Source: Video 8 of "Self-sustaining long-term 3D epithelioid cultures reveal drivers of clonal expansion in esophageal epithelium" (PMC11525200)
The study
The authors grow mouse esophageal epithelium as layered sheets on permeable membrane inserts ("epithelioids"), keep them for months without passaging, and study how labelled or mutant cell populations behave in them.

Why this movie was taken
It is one of several lineage-tracing examples. Cells from Rosa26-confetti/confetti mice were given Cre by adenovirus in culture, which switches on a heritable, randomly chosen fluorescent colour in each labelled cell and its descendants. The colour is a neutral label. A patch of one colour (a single-colour area) can come from one cell or from neighbouring cells of the same colour. Green and red/orange signals are visible; the paper does not say which fluorescent protein each is. One region of one culture, in low-growth-factor medium, was imaged repeatedly in an Incucyte (×4 objective). Single panel; 14 frames, printed labels from 4 to 20 weeks; imaging was weekly, so some weeks are probably not shown. Scale bar 1 mm. Which patch is the intended example is not stated in the caption.

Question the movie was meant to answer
How do the size and number of single-colour areas in the same region change, if at all, over months of continuous culture?

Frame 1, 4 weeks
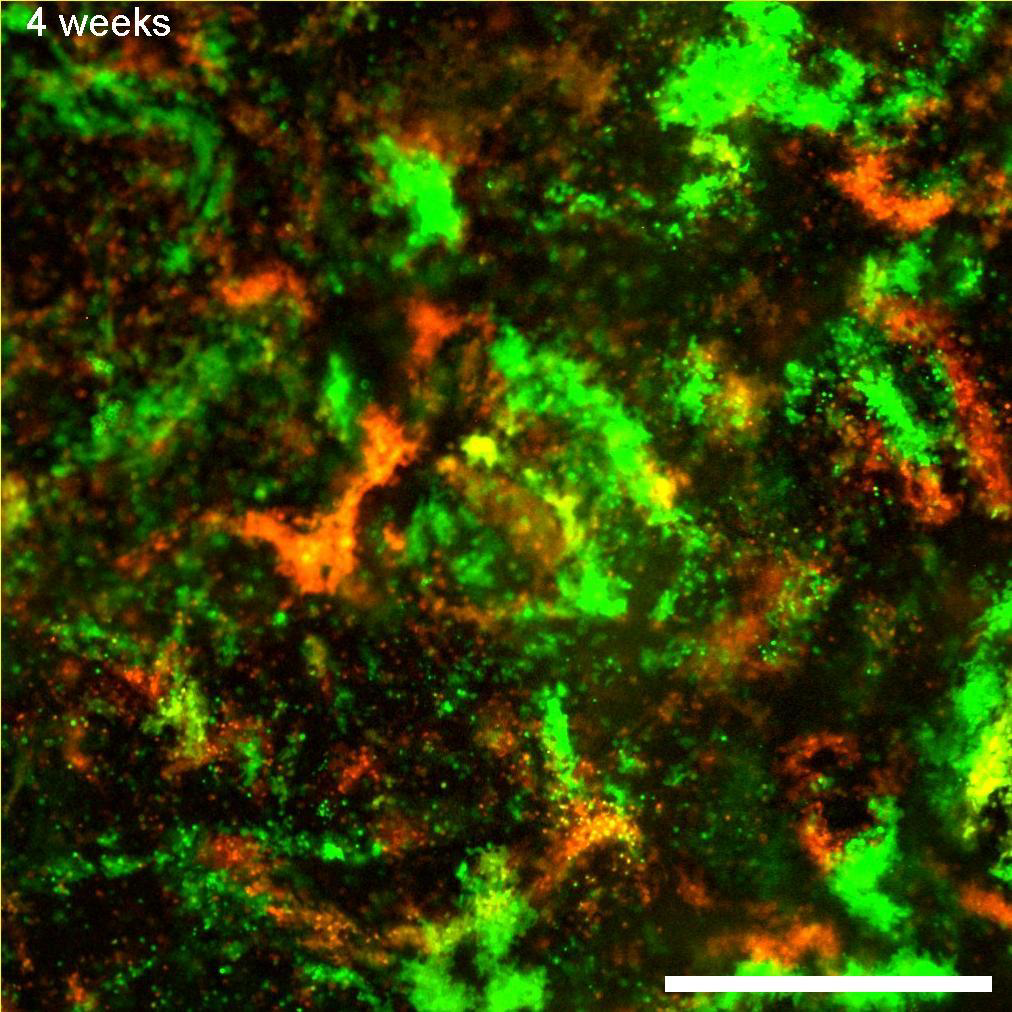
This epithelioid is a layered keratinocyte sheet. In mouse esophageal epithelium, progenitors in the basal layer divide to produce more progenitors or cells that differentiate, move up through the suprabasal layers and are shed. Each loss is balanced by a division nearby, so a lineage expands only as its neighbours are lost. Cre gave individual cells a heritable neutral label, so every patch reports ancestry rather than an advantage. If progenitor fates are random and balanced, many lineages should disappear by differentiation while the few survivors spread, leaving fewer, larger areas over the months ahead.

At 4 weeks the sheet is still a fine mosaic. Many small labelled groups and isolated speckles lie among irregular, ragged patches, the larger ones several hundred micrometres long. Those patches probably contain many related cells, although neighbouring lineages with the same label could have merged. The speckles may be small clones or differentiated cells on their way out; this wide-field view cannot separate the layers. Where both signals coincide, lineages may be stacked, or cells may carry two recombined alleles, which the homozygous confetti genotype allows. Dark regions need not be empty: they probably hold unrecombined cells or cells with labels not shown. One time point cannot yet reveal which lineages will persist.

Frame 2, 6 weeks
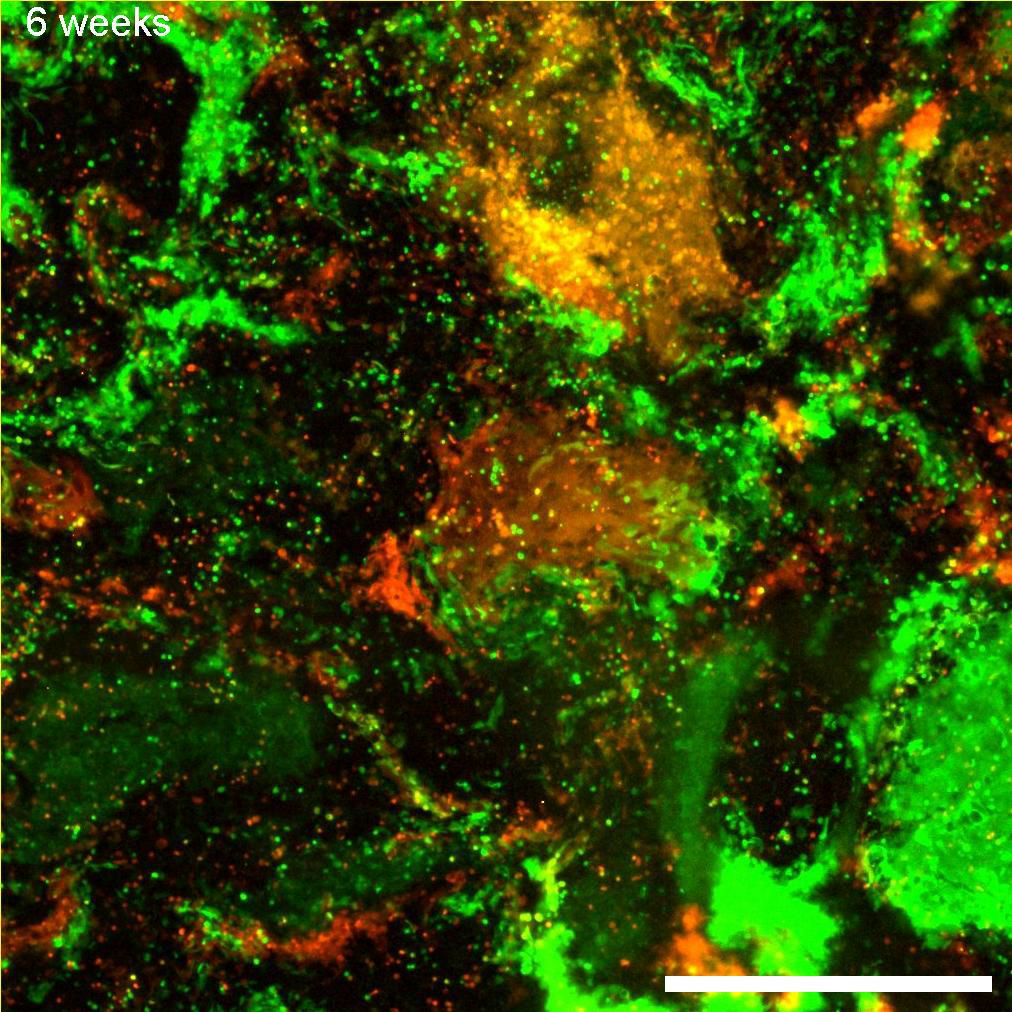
The epithelioid is replacing its cells fast enough that few patches from 4 weeks can be matched with confidence. Broader, more coherent areas now stand among the fragments: two with red/orange signal through the middle and upper sheet, and a GFP-like one near the edge, each roughly 0.8 to 1 mm long. The last lies where a smaller patch of the same label sat earlier, so it may be that lineage expanding or merging with kin-coloured neighbours.

The other two occupy ground that showed little matching signal, and filling it would take thousands of basal cells. Balanced division alone probably cannot do that in two weeks. More likely, upper layers were shed and exposed lineages already beneath, or the focus or field shifted, as the sharper detail suggests.

Many speckles now resolve as single rounded cells scattered over patches of either label, which favours differentiated or shed cells over tiny clones. Coarsening is plausible, but not yet established.

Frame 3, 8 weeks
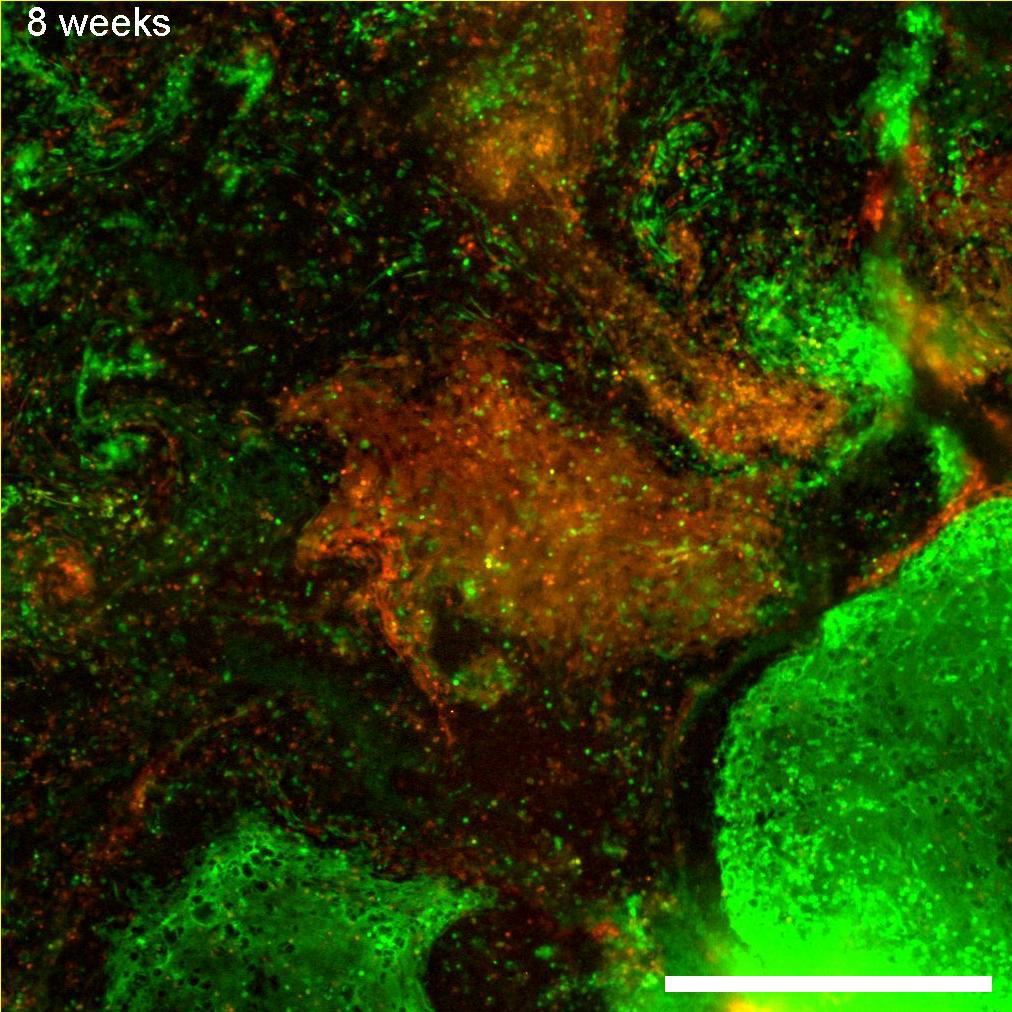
The epithelioid is coarsening: large single-label domains now dominate ground where small fragments were mixed two weeks ago. The GFP-like domain at the edge has advanced roughly 0.4 to 0.5 mm inward. A separate same-label patch just below it is no longer distinct; it may have merged or been pushed aside. The domain's smooth, rounded margin, with a strand of the other label wrapped along it, suggests a cohesive group displacing neighbours, although the same outline could mark a fold or overlapping layer.

The central domain persists and is now about 1.5 mm across, so my earlier doubt that it reflected only focus or exposed layers is weakened. Its upper neighbour has instead thinned into a diagonal band, and nearby strands curl, so cells are probably also being carried by tissue flow rather than only replaced locally. Many small GFP-like patches elsewhere are fainter or gone, consistent with lineage loss. The second GFP-like domain, pierced by dark gaps, has probably grown in from outside: a wider companion movie of this culture (Supplementary Video 7) shows a large domain of this label just below the field at 6 weeks. Neutral labelling gives no reason to infer fitness, and merging inflates apparent clone size.

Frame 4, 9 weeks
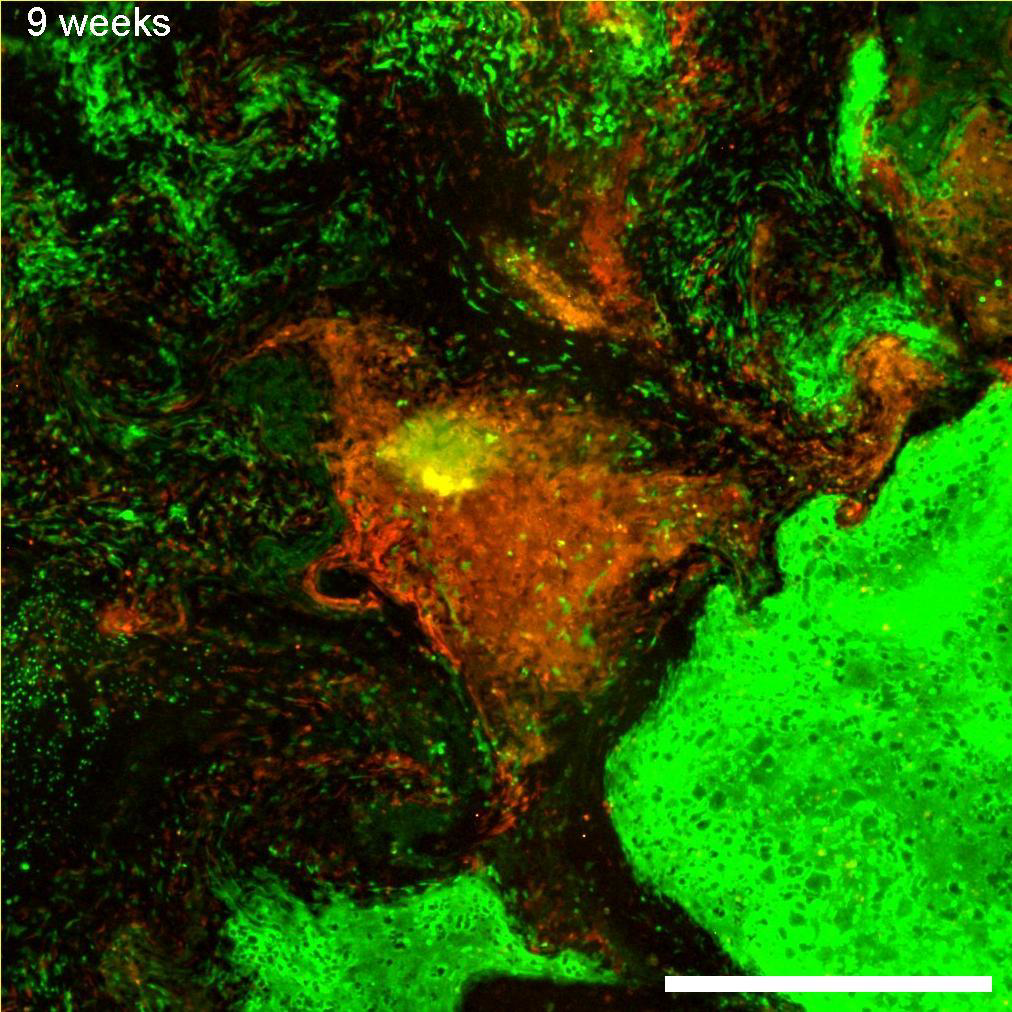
The GFP-like domain at the edge is still invading, its inward margin about 0.3 to 0.35 mm further on in one week, or dozens of cell widths. That is too fast for random replacement alone, and its lowest flank draws back by about 0.25 mm meanwhile, so the cells are probably being carried or pushed collectively rather than spreading on every side. Its border is now notched, with a curled strand of the other label caught in one notch, as expected if neighbours are sheared along a moving boundary.

The lower GFP-like domain has shifted about 0.3 mm toward it, while the central domain between them has narrowed and drawn out into a tail: flow redistributes lineages without necessarily changing their cell number. Round dark gaps in the large domain may be unlabelled or large differentiated cells.

Small GFP-like groups are conspicuous again in the upper sheet, so I was too quick to read their fading as lineage loss; focus or overlying cells probably hid them. The new double-signal spot in the central domain could be stacked layers.

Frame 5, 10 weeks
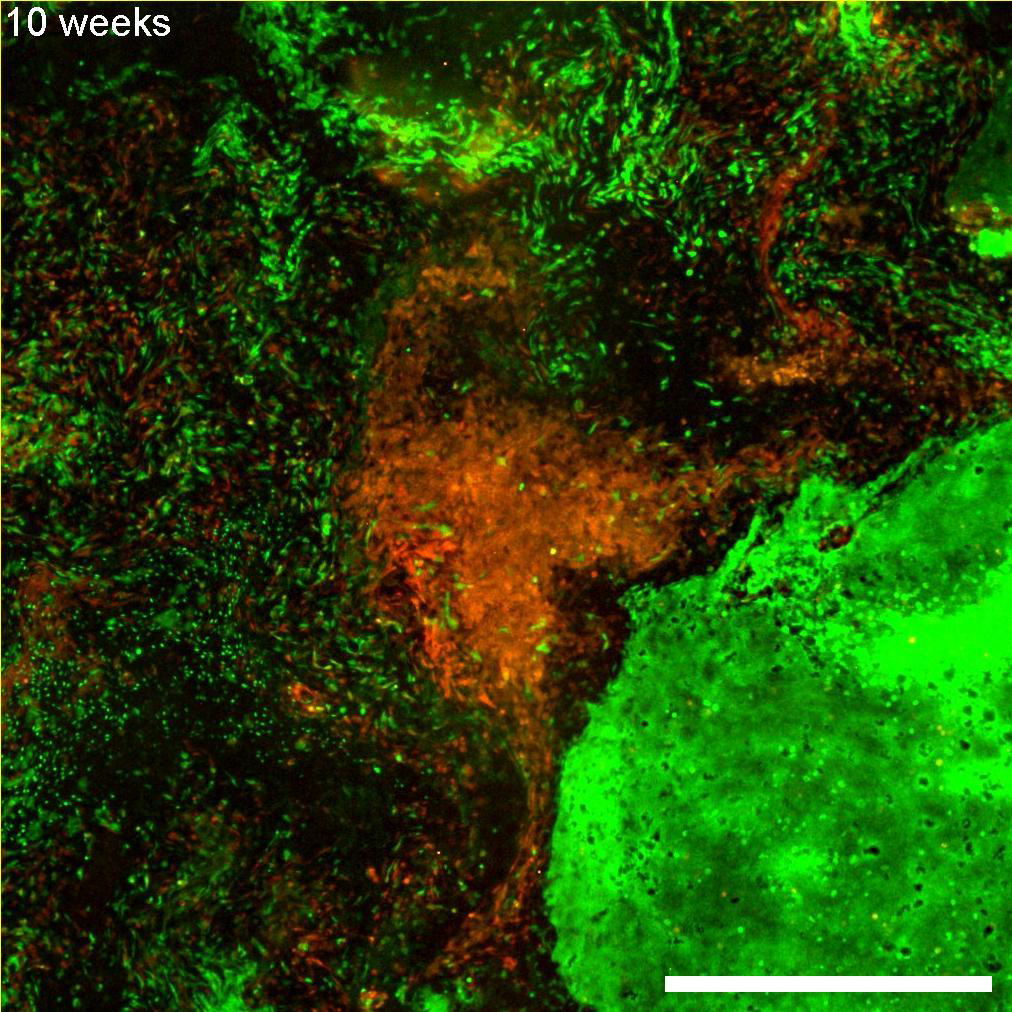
The GFP-like domain is still gaining ground, but unevenly, which fits a cohesive sheet deforming rather than spreading equally outward. Its front moved about 0.2 mm inward at the bulge and roughly 0.5 mm along its lower flank, while its upper edge hardly moved or fell back by up to 0.1 mm. The notch has closed around what is probably the curled strand seen last week, leaving a small pocket of the other label enclosed. The central domain's tail now runs as a long strand beside this margin, as expected if its cells are being squeezed and drawn along it.

The lower GFP-like domain has left the field rather than died out: the wider companion movie shows it at 10 weeks as a domain of several square millimetres, its upper tip at or just below this field's edge, still separate from the large domain. The double-signal spot has vanished, favouring a temporary overlying layer over cells carrying both labels. The large domain's interior is dimmer, with smaller dark gaps, perhaps after shedding upper cells, though focus could contribute. Elsewhere, elongated cells of both labels remain intermixed, so coarsening is local.

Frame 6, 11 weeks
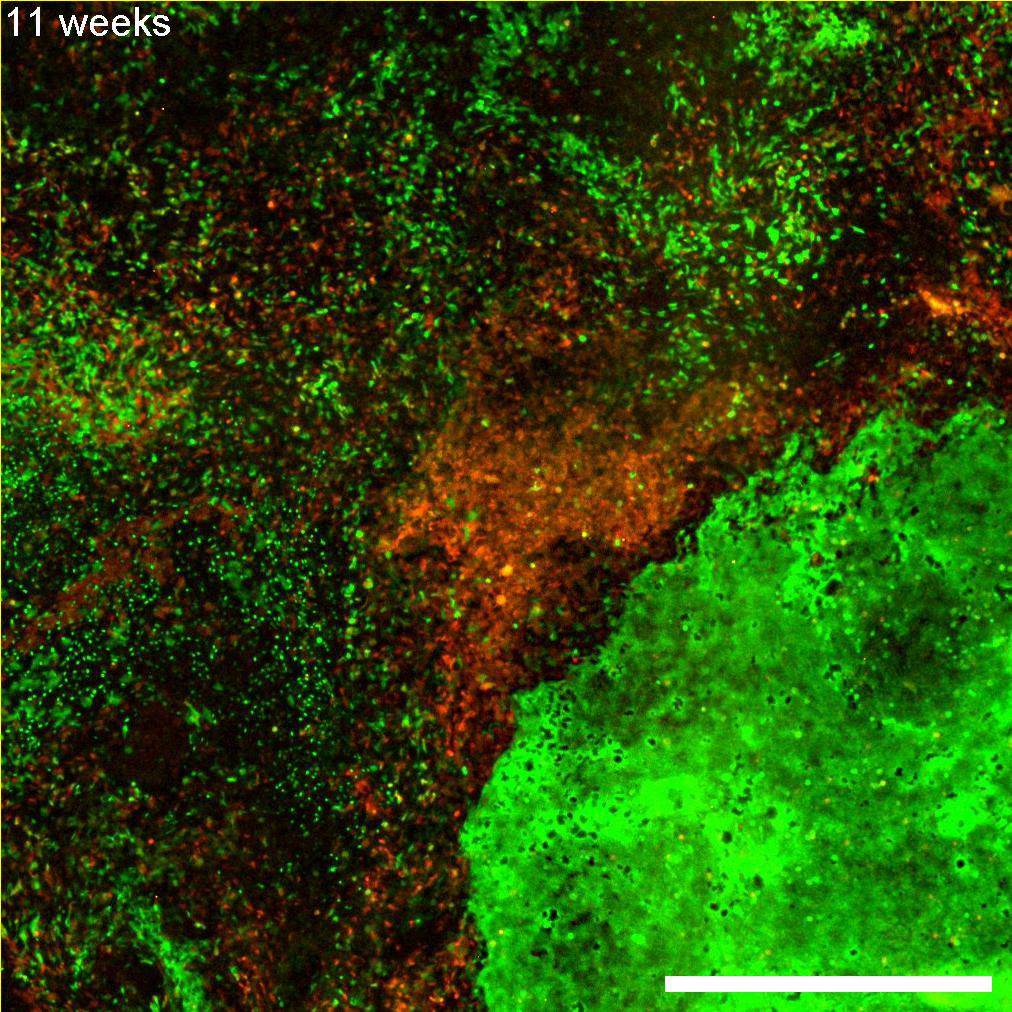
The large GFP-like domain keeps expanding, and its front again moves unevenly. It advances 0.2 to 0.3 mm along its lower flank and 0.1 to 0.2 mm along much of its upper edge, yet only about 0.1 mm at the bulge facing the central domain. What may be the enclosed pocket is now a speck less than 0.1 mm from where it lay, although a second speck of the same label nearer the margin could be it instead. If the nearer one is right, field drift cannot explain the advance, and most of the pocket's cells were probably shed, covered or displaced. The setback at the upper edge was temporary.

The central domain persists but loses about a quarter of its area and shortens along the front. Its long strand breaks into scattered cells, and strands elsewhere give way to shorter cells, perhaps because aligned upper layers were shed or the focal plane changed. Dark, cell-sized gaps are more numerous near the domain's front, so last week's shrinkage was not a lasting trend.

Small, uniform dots persist as a group beyond the central domain. Confetti includes a nuclear GFP [PMC6900974], so these may be nuclei of a living lineage, not shed cells as I favoured at 6 weeks.

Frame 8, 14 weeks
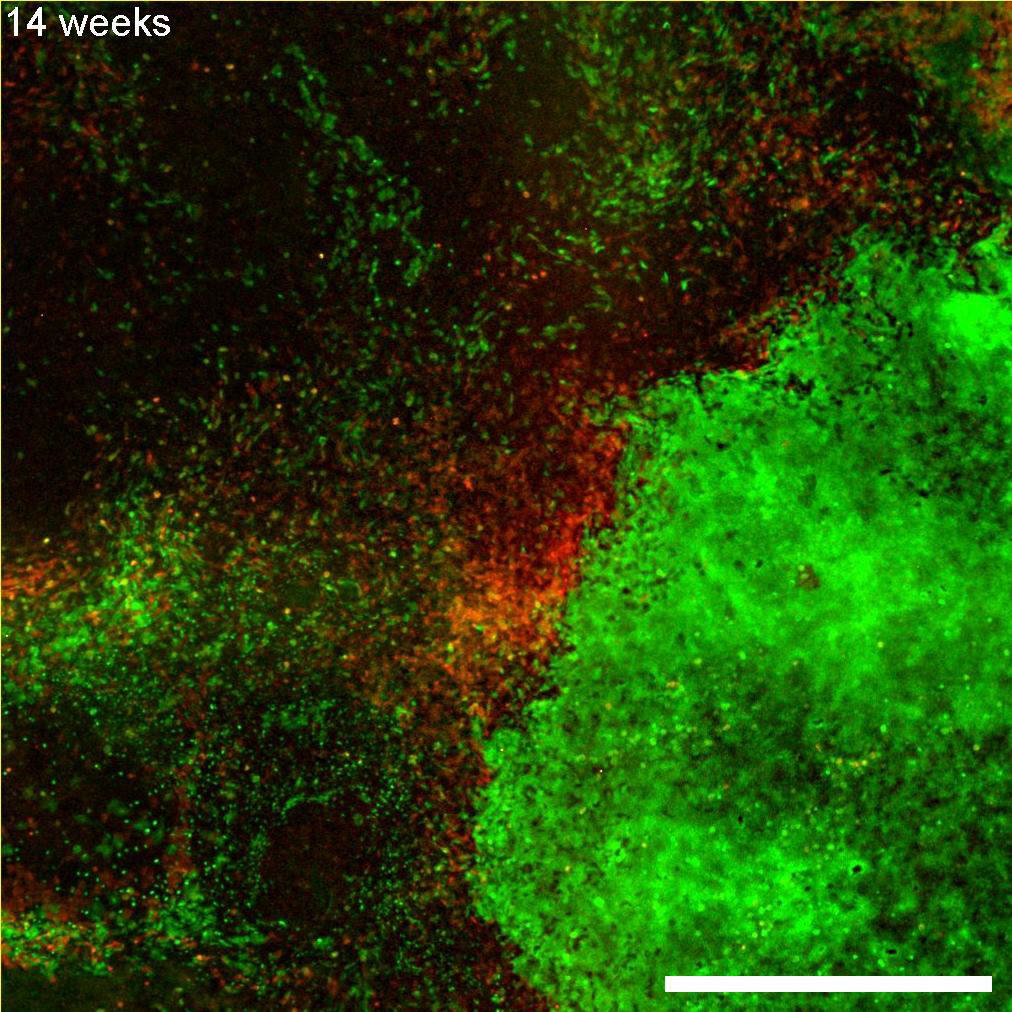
The large GFP-like domain is still growing, but its active front has switched sides. Its upper margin advances roughly 0.4 to 0.6 mm, while its lower flank, which led earlier, stalls or slips back about 0.1 mm. What is probably the same small inclusion of the other label stays within about 0.1 mm inside it, so this is expansion rather than field drift.

Beyond the front, the tissue moves the opposite way. The dot-bearing region and its dark disc are carried about 0.6 mm down and toward the domain, and a strand there swings from oblique to nearly upright, which suggests a shearing or turning flow. Travelling together, the dots look anchored in tissue, supporting nuclei over loose cells.

The central domain is squeezed into a smaller remnant against the margin. The upper sheet opposite the domain has lost most of its small labelled groups, and they remain sparse. Unlabelled lineages may have replaced them, though flow or overlying layers could contribute. The domain's dark gaps are now less distinct, probably partly from softer focus.

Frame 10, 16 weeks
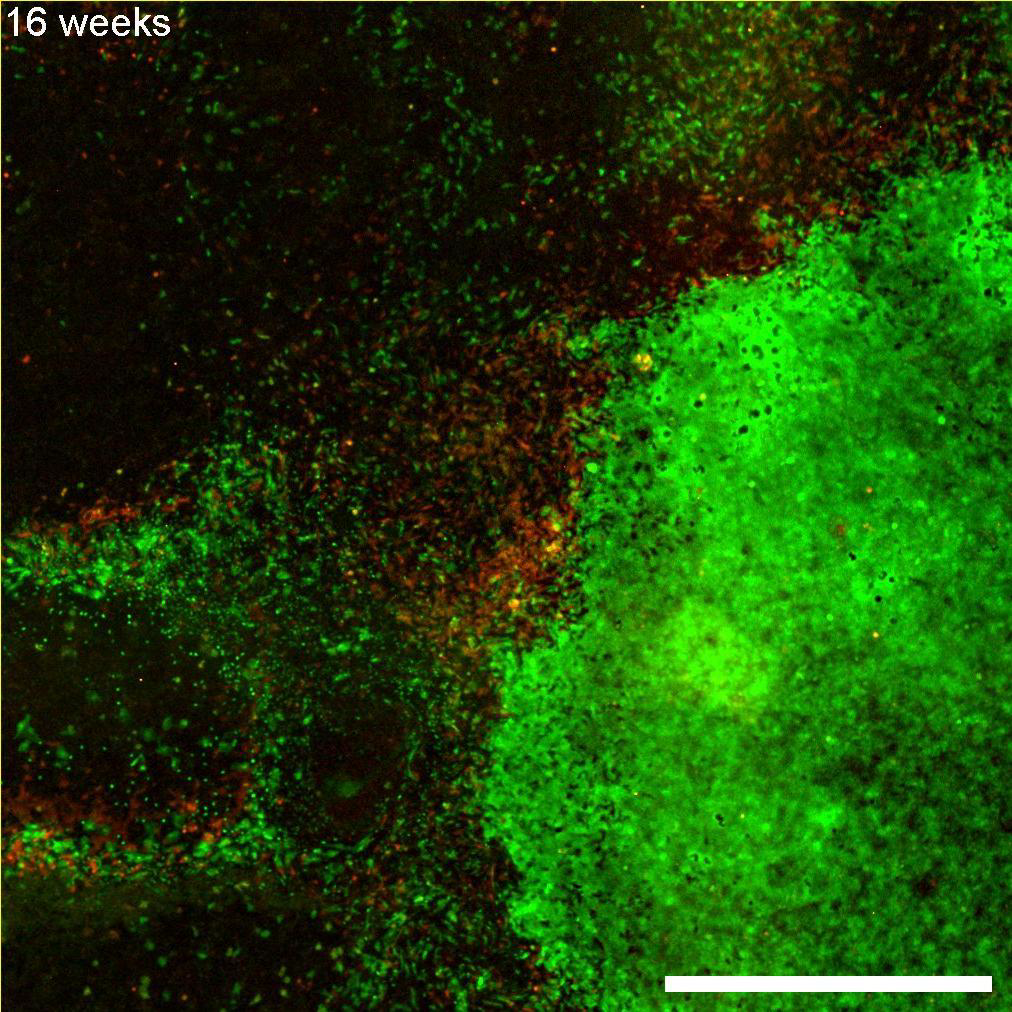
The GFP-like domain is still enlarging, although much of the motion at its margin is now shared with the tissue around it. Its share of the field barely changes until 15 weeks and then rises, about an eighth overall. The wider companion movie shows the whole domain growing by roughly a quarter in these two weeks, so the pause here reflects shifting tissue or field more than halted growth. Its small inclusion moves about 0.2 mm up and outward, while the upper margin moves up by about 0.25 mm, leaving little advance there. Its lower flank holds. The clearest gain is into the central domain, roughly 0.1 to 0.2 mm, and those neighbours are now sparser and more mixed, probably through dispersal, shedding or replacement.

The dot-bearing region and its dark disc move about 0.35 mm up and toward the domain, undoing part of their earlier descent. That weakens my 14-week case for a sustained shearing flow: the sheet may shift back and forth, or the field may have been repositioned.

Round gaps are distinct again near the upper margin. They were larger and bright-rimmed at 15 weeks, and such rapid turnover suggests vacuoles, fluid pockets or short-lived differentiated cells rather than stable unlabelled clones. The upper sheet remains sparsely labelled.

